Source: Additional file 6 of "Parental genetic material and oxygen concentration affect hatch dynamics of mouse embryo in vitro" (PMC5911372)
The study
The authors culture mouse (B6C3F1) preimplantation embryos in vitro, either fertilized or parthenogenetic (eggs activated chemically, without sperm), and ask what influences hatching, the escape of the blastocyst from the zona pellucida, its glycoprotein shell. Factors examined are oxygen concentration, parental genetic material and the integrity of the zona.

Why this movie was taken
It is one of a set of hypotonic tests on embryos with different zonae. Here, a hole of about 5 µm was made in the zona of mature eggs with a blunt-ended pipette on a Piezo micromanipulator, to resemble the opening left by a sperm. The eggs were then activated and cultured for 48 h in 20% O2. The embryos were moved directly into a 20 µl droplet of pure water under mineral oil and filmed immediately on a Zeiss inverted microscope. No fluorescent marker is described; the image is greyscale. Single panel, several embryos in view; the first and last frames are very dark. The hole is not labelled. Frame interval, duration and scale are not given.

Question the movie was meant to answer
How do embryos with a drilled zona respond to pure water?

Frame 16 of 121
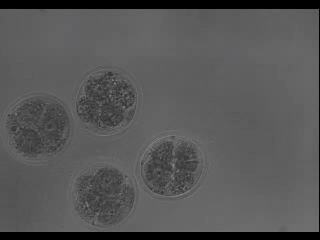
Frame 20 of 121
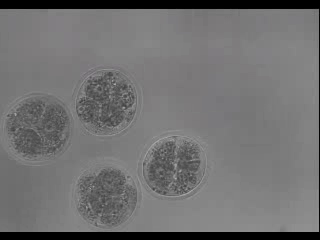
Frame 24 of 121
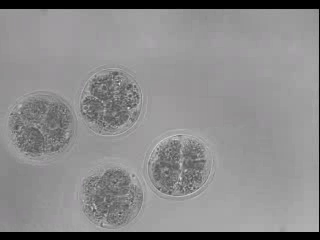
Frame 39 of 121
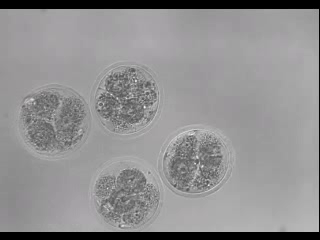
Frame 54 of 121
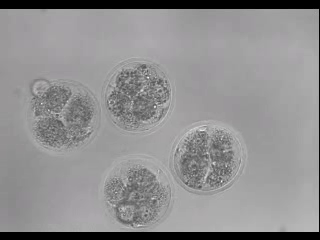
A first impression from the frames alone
Clear bleb grows, disappears and regrows at one fixed outlet before the large escape. Seen: a nearly granule-free sphere grows from about 23 to 36, is reduced to a small bright patch at 39, is round again near 43, reduced at 46, and regrows as a larger protrusion by 53-59. Established: blebs form where membrane detaches from cortex under pressure. Inference: the outlet works like an intermittent relief valve, with the bleb draining back, bursting and resealing, or pinching off in turn. A small hole would also sieve cytosol from organelles. No granules accompany the early losses, so these are not obvious bursts of whole cytoplasm. Tilting out of focus remains possible.

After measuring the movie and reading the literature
Clear bubble at zona hole shrinks and regrows
In one of four early mouse embryos with a small hole made in the shell and placed in pure water, a clear bubble at one spot swelled, shrank twice and regrew before cell contents came out there, which resembles behaviour already described for other cells in water.

The cause of the bleb's cycling is untested: the movie has no membrane or volume marker, focal stack or time stamp. What can be said is what was seen, in one of four drilled embryos.

An embryo in pure water swells against its zona, and a gap is where membrane can escape. In the left embryo a clear sphere grows from 2.5 to 7 px radius by frame 38, is a flat bright scrap at 39-41, is 7 px again at 42-43, 3.5 px at 44-46, then grows to 9 px by 61-63; a large body escapes at 64. The first reader saw this correctly. The movie repeats pictures, so each dip, and the recovery between them, is a single real image. Two dips do not establish a rhythm.

It is unlikely to be focus: sharpness hardly changes and the scrap at 41 is crisp. It is not noise: the same detector never scores as high in undrilled embryos, though it missed the bleb at 56 and 61 and failed on the fertilized movie. The site holds only to 3-6 px.

The reader thought nothing left during the early losses. Across the cell-free field there is no dark spot in six images before the first collapse, then exactly one in the collapse image. That favours leakage, but it is one object, 30 px from the outlet and near the image edge. Three results go the other way or are neutral: the second collapse brings no separate spot, only enlargement of the first; the neighbouring blastomere shows no lightness step of its own at collapse (+1.1 against +0.9 in a control); and its later lightening (130.8 to 136.2) is partly shared by the lower cell (119.2 to 122.3).

Of the other drilled embryos, the bottom one loses a 9.5 px bleb as a cloud appears and later shows new spheres, the right one has a clear bleb at 84 and granules at 86 with no cycle, and the top one shows nothing within the movie. In the fertilized movie, three of three embryos in view have clear blebs or bulges before granules; none clearly cycles, though one has a faint bubble at 19-20 and another at 28-30. Undrilled: none of four.

I put swell, leak, reseal and refill at about 50%, with drain-back without rupture close behind. The paper reports only that cytoplasm came out, and Fig. 4b is a single still. Cells in distilled water are already known to bleb, rupture and refill. What remains is a fixed zona outlet, in one embryo.

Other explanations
1. Retraction or drain-back without rupture: about 32%. For: no granules or separate new release at the second collapse; no lightness step; blebs in dilute medium are known to retract. Against: the outside spot timed to the first collapse. Not separable without time stamps and a membrane label.
2. Two or more successive blebs, not one cycling: about 13%. For: the last one sits 3-6 px away and has granular texture; file 4's left embryo holds two blebs side by side. Against: the same general site and intermediate remnants.
3. Focus or rolling out of plane: about 4%. Against: unchanged sharpness, crisp flattened remnant. No focal stack, so not zero.
4. Pinch-off: about 1%. No free sphere is seen beside the left embryo.
A swollen polar body is not excluded. The organelle-sieve idea was not tested, and the later 9 px bleb has granular texture.

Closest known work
Nearest: PMC7750460 (opened). CHO cells at or below 32 mosM, including distilled water: larger blebs appear and disappear, spherical 'cell-vesicles' rupture slowly with leakage, usually leaving a smaller vesicle, and the rupture cycle can repeat. Same: blebbing, collapse and refilling in water. Differs: no zona, many sites, not embryos. Left as new: only that the cycle is seen at one zona outlet, in one embryo.
PMC4197780 (opened): lipid vesicles in deionized water undergo swell-burst cycles with pores that reseal; no cell.
PMC4632591 (opened): blebs expand in 10-30 s and retract in 1-2 min; supports the drain-back rival.
PMC8564066 (opened): piezo holes in mouse zona for hatching; passages read have no hypotonic test.
PMC1550249 (opened): laser zona hole before ICSI; nothing on blebs in passages read.
PMC7817837, PMC13083957: search listing only, general bleb biology.

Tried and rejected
Zona-circle fit locked onto the cell mass. Bottom-outside texture window was dominated by the black border. Bright-area threshold tracked background. Disc detector failed on file 4, so file 4 was re-viewed at high zoom. Bottom-bleb fit at 56 (r=4) is a misfit: the sphere is intact by eye, so no earlier cycling is claimed there. Lightening of the left blastomere as proof of leakage: weakened by the lower control and by the lack of a step at collapse. Frame reordering rejected by monotonic drift. My first version stated 60% and used the lightening with only the upper control; both are corrected.

